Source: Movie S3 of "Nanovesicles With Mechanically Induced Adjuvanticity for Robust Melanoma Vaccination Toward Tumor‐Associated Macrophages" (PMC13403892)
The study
The authors make drug-carrying polymer nanovesicles whose rigidity is tuned by attaching helical polymer chains of different lengths, and test how macrophages respond to vesicles of different rigidity, including through the mechanosensitive calcium-permeable channel Piezo1.

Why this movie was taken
It is one of a set comparing PBS, several vesicles and a Piezo1 agonist. Here the treatment is PEAMP, the undecorated, softest vesicle, without cargo. Cells are cultured mouse RAW264.7 macrophages made M2-like with IL-4 and loaded with Fluo-4 (green, brighter when intracellular calcium rises). The vesicles carry no stated label here. Left panel: no inhibitor, GsMTx4(-). Right panel: pre-treated for 30 min with 3 µM GsMTx4, a Piezo1 inhibitor, GsMTx4(+). Treatment was in calcium-containing medium at 37°C. Confocal imaging, one image every 15 s for 10 min; printed clock; scale bar 10 µm. The inset graphs (F-F0 against time) are overlays, not part of the image.

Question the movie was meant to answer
Does Fluo-4 signal in macrophages change during 10 min with PEAMP, and does it differ with GsMTx4 pre-treatment?

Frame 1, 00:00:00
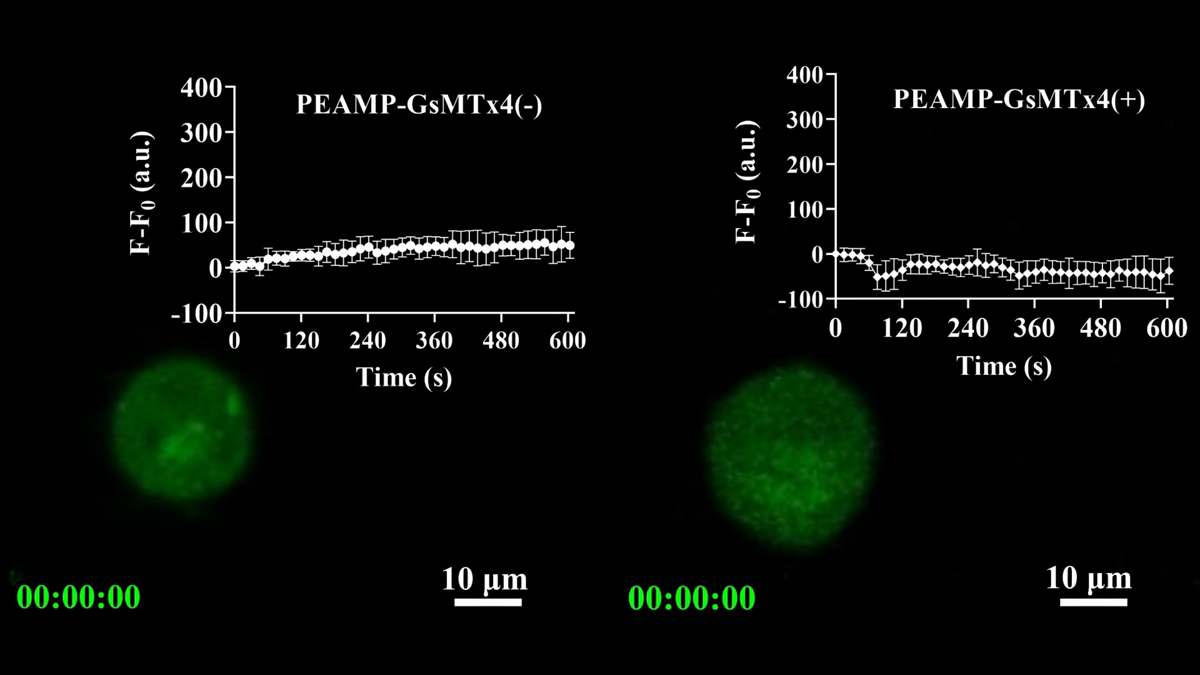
Each macrophage is holding its resting calcium low, and that baseline is what the vesicles will challenge. Macrophages keep free cytosolic calcium near 100 nM, against millimolar levels outside, by pumping it out across the plasma membrane and into the endoplasmic reticulum. Piezo1 sits in the plasma membrane and opens when membrane tension rises, so calcium runs in down that gradient; release from internal stores can add to it. A vesicle that presses on or bends the membrane during binding or engulfment could supply such tension. PEAMP is the softest vesicle, so it probably deforms against the cell and pulls weakly on the channel. GsMTx4, a peptide that enters the lipid bilayer and blunts mechanical gating, tests the channel's part, though it also affects other cationic mechanosensitive channels.

At time zero both cells are rounded and intact, with dim Fluo-4 throughout, as expected for unstimulated cells. The untreated cell has a brighter central patch and a small bright spot at its edge; the inhibitor-treated cell is larger and finely mottled. Uneven dye loading, dye trapped in organelles or cell thickness could explain these differences, because Fluo-4 is not ratiometric. Each cell must therefore be compared with its own start.

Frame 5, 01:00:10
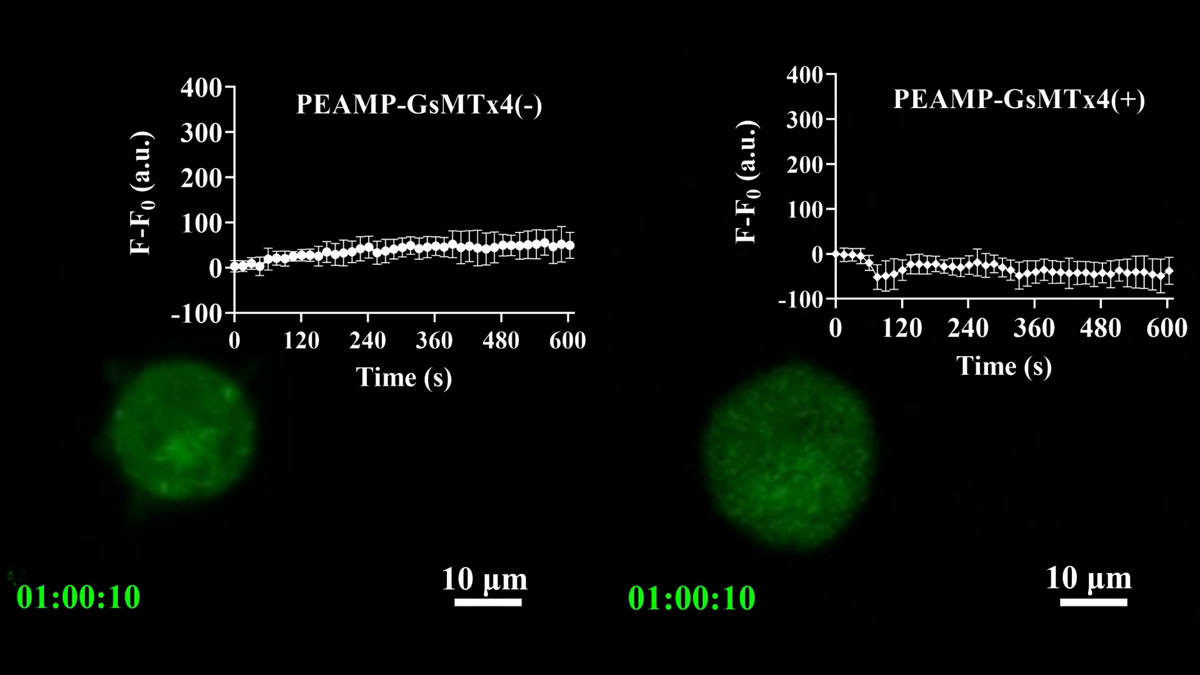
Neither macrophage mounts a calcium surge in the first minute (the clock reads minutes first). Strong opening of Piezo1 would raise Fluo-4 throughout the cytosol within seconds, but the untreated cell brightens by only about 6–8% over the minute, and the inhibitor-treated cell fluctuates by about 5% without a trend. The small rise spreads through the cytosol rather than starting at one site, so it could be a slight net calcium entry that pumps and buffers soon balance; a focus or illumination change of this size would look the same.

The untreated cell becomes more active at its surface: faint, dye-containing projections appear at several points around its margin over successive frames. They are probably actin-driven ruffles or filopodia. Unstimulated macrophages are known to ruffle constitutively, and in human macrophages chelating cytosolic calcium did not stop the fluid uptake that ruffles serve (PMC4823870), so this activity need not mean a calcium response. Without labelled vesicles, contact with PEAMP cannot be shown. The bright spot at its edge persists for the whole minute, brightening and then returning to its starting level, which fits dye in an organelle or membrane fold better than one brief calcium release.

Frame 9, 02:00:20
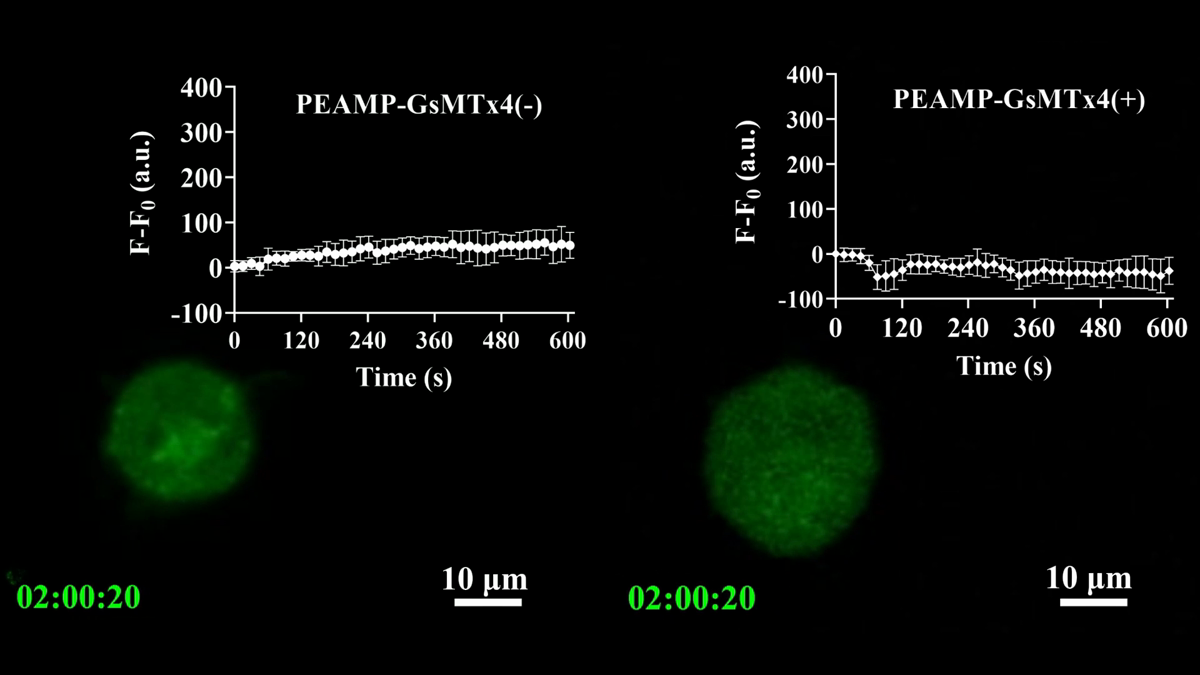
The macrophages still keep cytosolic calcium under control, and two minutes with PEAMP have produced no wave or spike. In the untreated cell, Fluo-4 stays a few per cent above its starting level and the central patch only becomes more streaked, probably as dye-rich organelles shift around darker, dye-excluding compartments. By contrast, in the paper's Yoda1 movie, where Piezo1 is opened chemically, the uninhibited cell doubles its Fluo-4 within this time. Any influx here is therefore small.

This cell's surface keeps remodelling: one thin process lengthens outward by several micrometres while a projection on another side fades. Such turnover is typical of filopodia or retraction fibres and needs no calcium surge.

The GsMTx4-treated cell becomes slightly dimmer, mainly where it had been brightest, and its signal evens out. Its outline has also become about 5% larger in area since the start, and its total signal is nearly unchanged, so spreading of the cell or a focus shift can explain the dimming without any fall in calcium. The overlaid average dips more sharply between 75 and 105 s than this cell does. An inhibitor-treated cell in the paper's PBS movie also dims, so the decline need not involve PEAMP.

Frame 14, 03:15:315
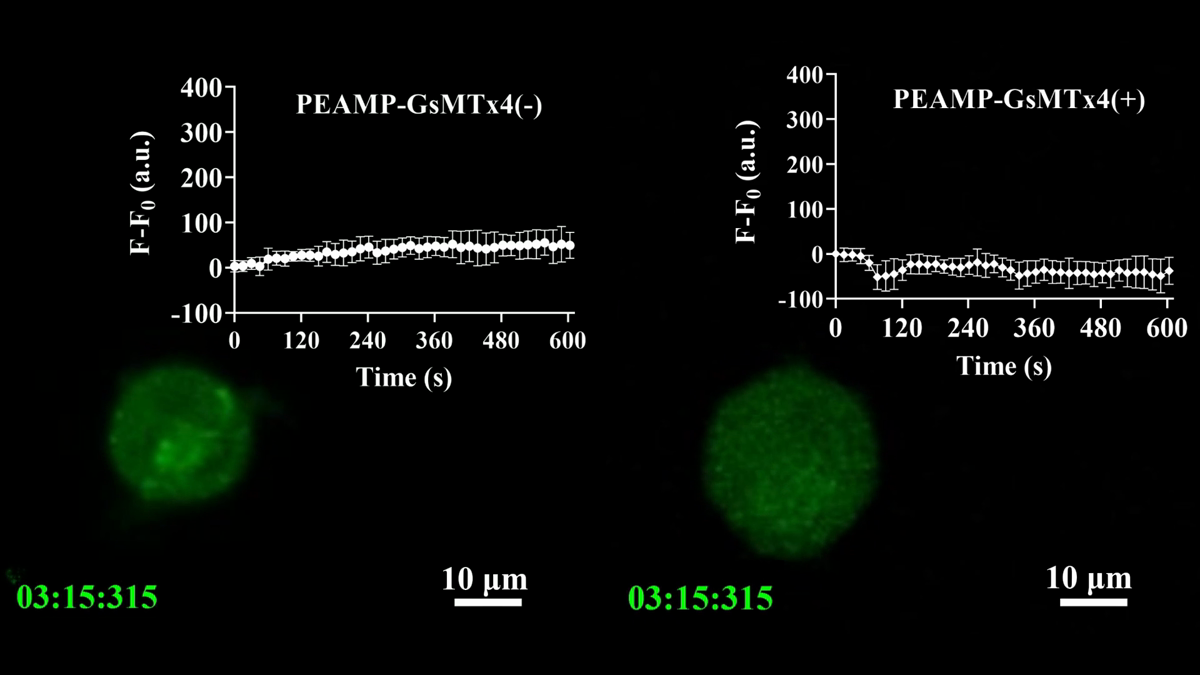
The untreated macrophage keeps remodelling its interior and surface without a cell-wide calcium rise. Its bulk cytosolic Fluo-4 stays close to the previous level, so any Piezo1 entry under soft PEAMP is still small enough to be cleared or buffered. The streaked central patch gathers into a more compact cluster over the minute, a pace that suits organelles being moved along the cytoskeleton; calcium released there would spread through the cytosol within seconds.

The thin process gives way to a broader, fainter fringe, probably a ruffle, and a second fringe extends from the opposite margin. Just inside the first, the edge spot fades, then returns brighter in the latest frames. A local calcium microdomain beneath the active membrane is possible, but a folded membrane or a dye-rich organelle drifting through focus explains it equally well.

The GsMTx4-treated cell drifts dimmer, to about 10% below its start, with no surge. It is not static: its round outline has become more angular, with a flattened base and a small blunt tip at the opposite end, so its cortex is being remodelled modestly under the inhibitor. This pair gives little evidence of a Piezo1-dependent response.

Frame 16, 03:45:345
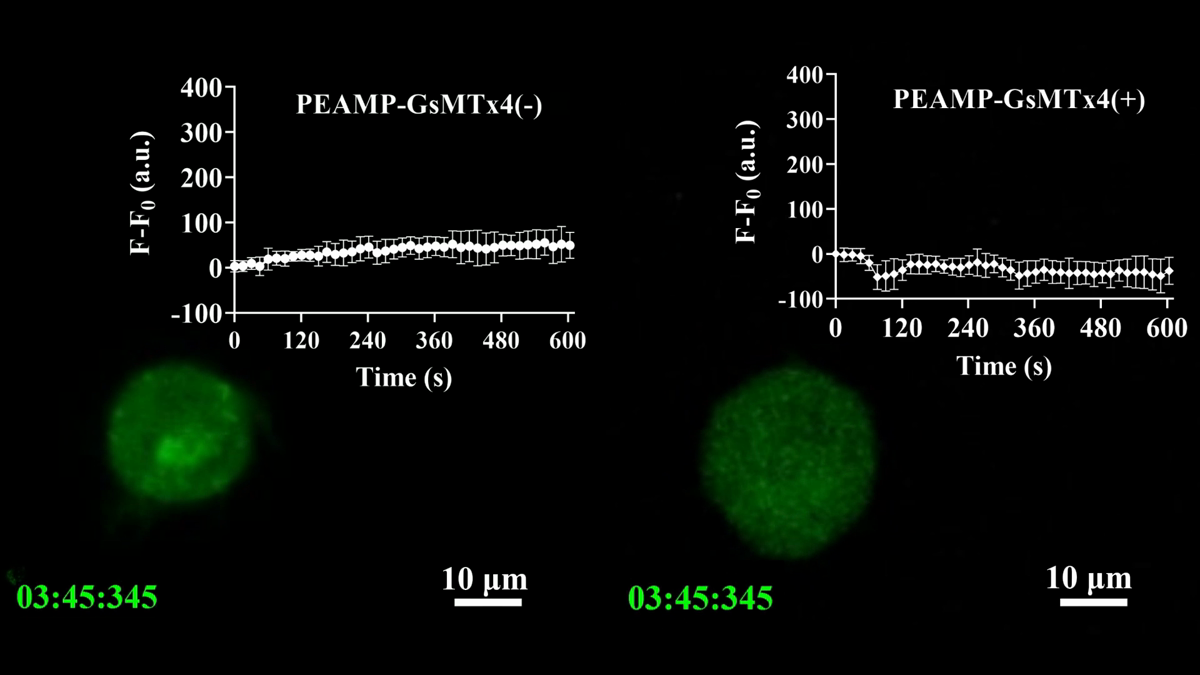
The untreated macrophage brightens slightly throughout: over 30 seconds Fluo-4 rises by about 10% in the cytosol and 15% in the central cluster. Calcium entering or leaving stores could do this, since the rise is cell-wide rather than spreading from one place. It is far smaller than a surge, however, and single images of a PBS-treated cell in the paper's control movie jump by a similar amount, so a focus or illumination change is just as likely. The edge spot does not lead the rise; it narrows to a bright streak and dims slightly while the cytosol brightens, as expected of a membrane fold or dye-rich organelle changing position rather than a source feeding calcium inward. The central cluster stays compact.

Outside the body, one fringe lengthens into fine, separate strands, while the opposite one, beside the edge spot, folds down along the margin. These are probably filopodia or ruffles turning over by actin assembly and disassembly.

The GsMTx4-treated cell holds its mottled, dim Fluo-4 signal and its small tip. The overlaid averages sit a little above zero without inhibitor and a little below it with it. A weak influx is possible, but this pair alone cannot assign it to Piezo1.

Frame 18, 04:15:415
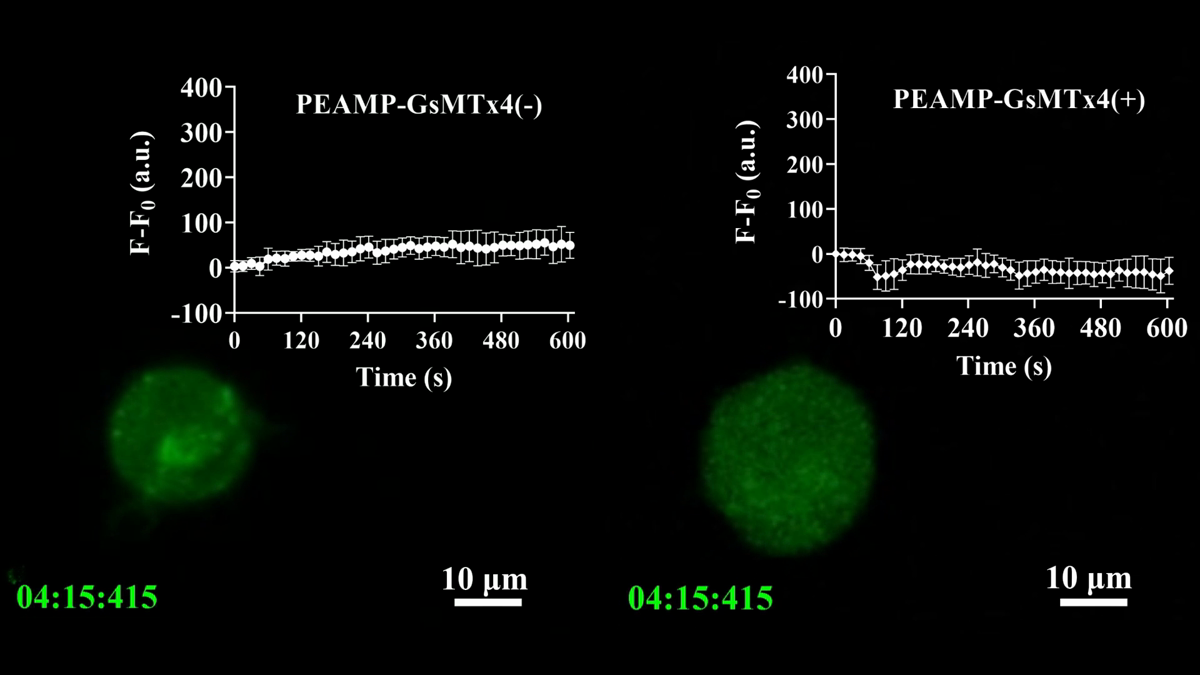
The untreated macrophage lets its small cell-wide rise subside. Fluo-4 stays about 10% raised at 04:00, then drops back by 04:15 to its level of a minute earlier, so the brightening lasted roughly 30 seconds and neither grew nor set off a surge. The edge spot follows a different course: it flares at 04:00 while the rest of the cell does not brighten further, then dims and spreads along the margin. Its repeated return to one site suggests a lasting structure, such as a membrane fold or dye-rich organelle, moving through focus, although images 15 seconds apart cannot exclude repeated brief calcium releases there.

Beside this spot, the folded fringe is drawn into a short, tapered projection, while the strands on the opposite side resolve into a curved, loop-like process. Actin remodelling probably bends and reshapes these extensions; a curved ruffle could precede fluid uptake, but no closure or internalised vesicle is visible.

The GsMTx4-treated cell brightens by about 9% over the same 30 seconds, back to near its starting level. A small rise can therefore occur despite the inhibitor, so fluctuations of this size in either cell are weak evidence for Piezo1. Neither mounts a surge to PEAMP.

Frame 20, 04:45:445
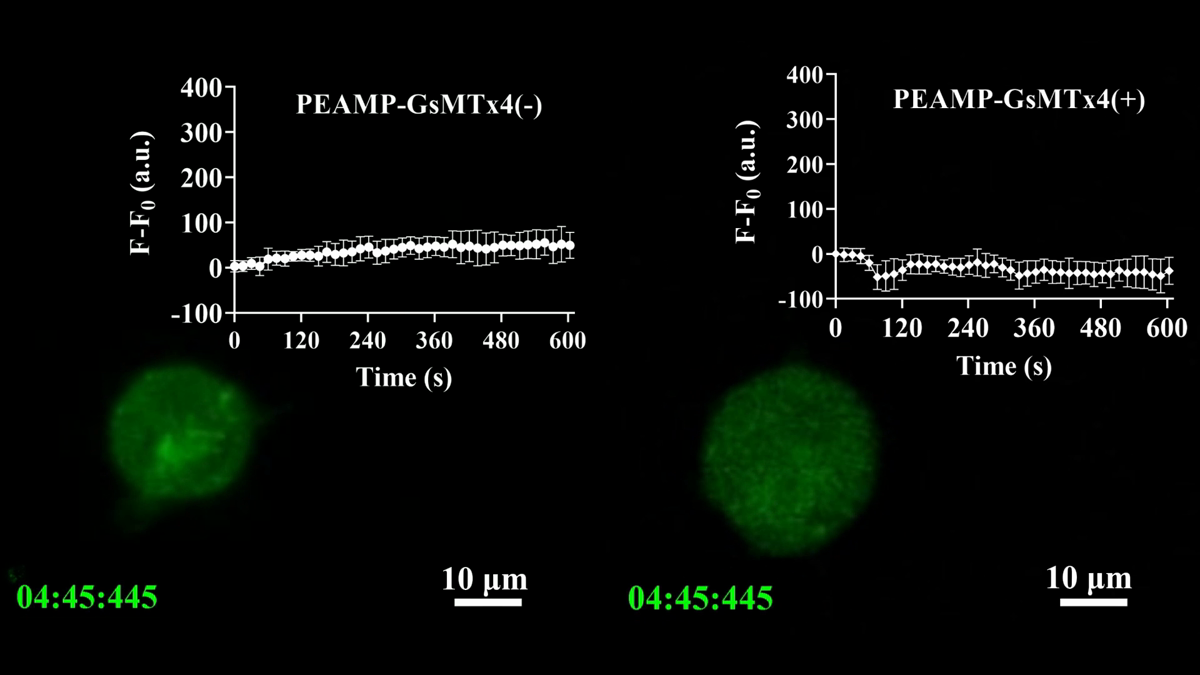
The untreated macrophage keeps remodelling on both sides while bulk calcium stays controlled. The loop-like process is replaced by a broader, denser fringe joined to the cell body, probably a ruffle folding back or a protrusion filling with dye-containing cytoplasm. Cytoplasm entering a protrusion brightens it without any rise in calcium, and the bulk cytosol rises by only a few per cent. On the opposite side, the tapered projection sharpens into a thin, straight spike several micrometres long, which by the last image points in a new direction. That is typical of a filopodium pivoting about its base. The edge spot beneath it dims at 04:30 and brightens again 15 seconds later, another return to the same site.

The central cluster opens from a compact patch into streaks fanning toward one side, so its organelles are probably still being rearranged along microtubules.

The GsMTx4-treated cell loses the brightening it reached at 04:15 and returns to its earlier dim level over 30 seconds. Its fine mottling changes from image to image, much of it probably detector noise rather than calcium events. Neither cell shows a surge to soft PEAMP.

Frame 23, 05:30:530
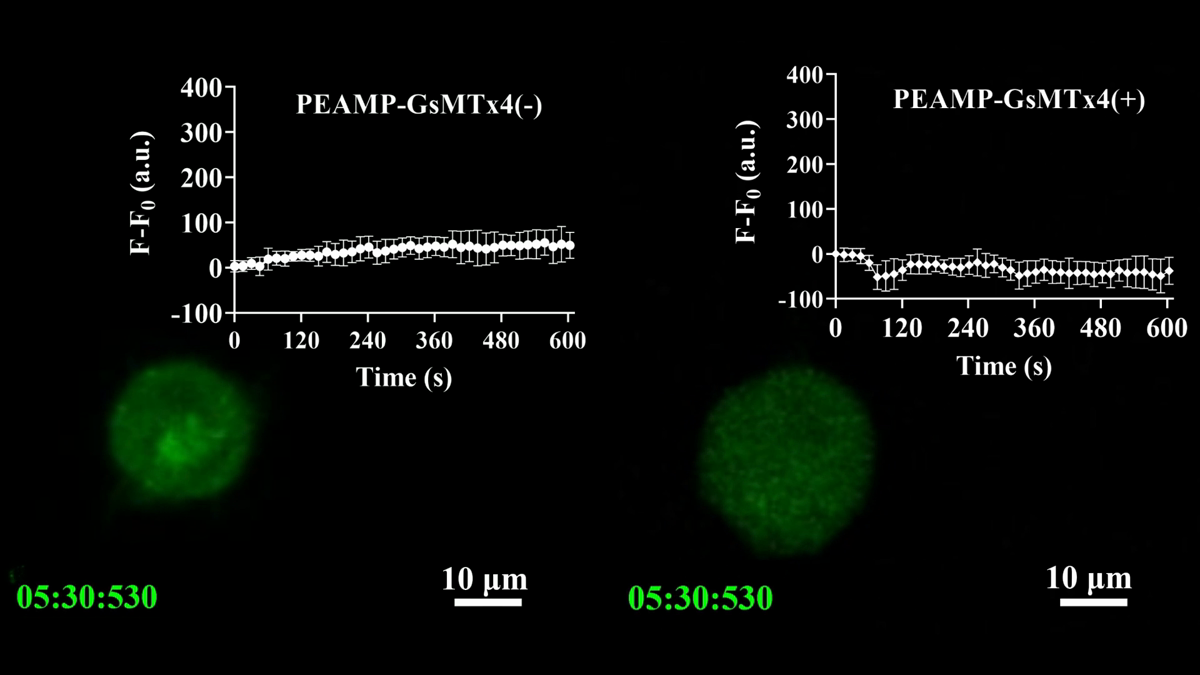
The untreated macrophage quiets its surface while keeping bulk calcium controlled. Over 45 seconds the broad fringe thins and draws back toward the cell body, the spike on the opposite side persists at 05:00 and then fades, and the edge spot dims to one of its lowest levels so far. This fits a transient ruffle and filopodium collapsing as their actin disassembles, although movement out of the focal plane would look similar. Cytosolic Fluo-4 rises by about 6% at 05:00–05:15 and falls back at 05:30, a fluctuation too small to link to the withdrawal. The central streaks draw together again into a compact, curved cluster, probably organelles still being rearranged near the cell centre.

The GsMTx4-treated macrophage stays about equally bright for 30 seconds, then dims by about 12% across its whole body in the last image. The overlaid average also steps down near 330 seconds, so this may be more than noise in one cell. A small fall in resting calcium is possible, but a focus or illumination change could also lower Fluo-4 everywhere at once, and a single image cannot separate these.

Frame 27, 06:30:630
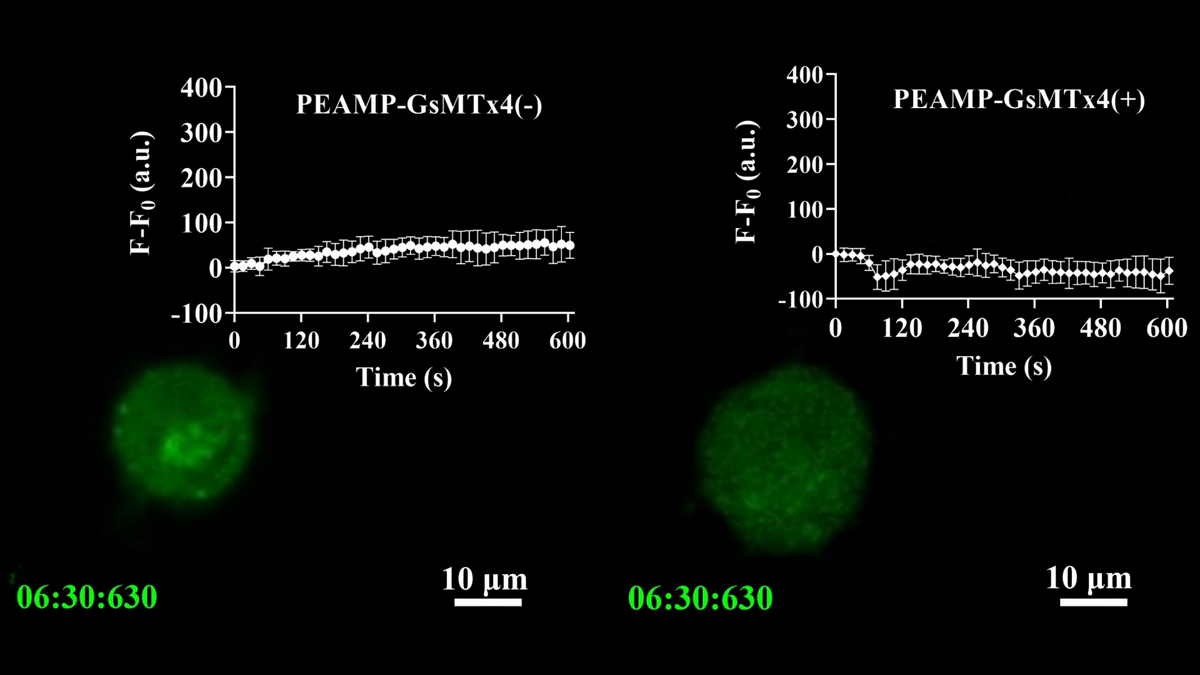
The untreated macrophage resumes surface activity without a calcium surge, so its quiet spell was brief. A thin process with a broad base grows from the side where the edge spot lay, then gives way within 15 seconds to a blunter fringe, while a faint extension reappears on the opposite side. Actin assembly and disassembly probably drive this turnover. Cytosolic Fluo-4 is about 6% higher at 06:30 than 15 seconds earlier; in a single image this is too small to call a calcium response.

Small Fluo-4 puncta become clearer just inside the margin, and several hold nearly the same places for 30 seconds or more. Such persistence suits dye-containing vesicles or membrane folds better than single brief calcium releases. They could be endocytic, but similar marginal puncta occur in the PBS-treated cell of the paper's control movie, so they need not be PEAMP uptake. The central cluster stays compact, with only small rearrangements.

The GsMTx4-treated macrophage recovers about half of its sudden fall by 06:00 and then holds there, still dimmer than before 05:30. Part of that drop was therefore a brief fluctuation, perhaps of focus, and part persists. A fine projection begins to show beyond its margin, reaching about 3 µm by 06:30.

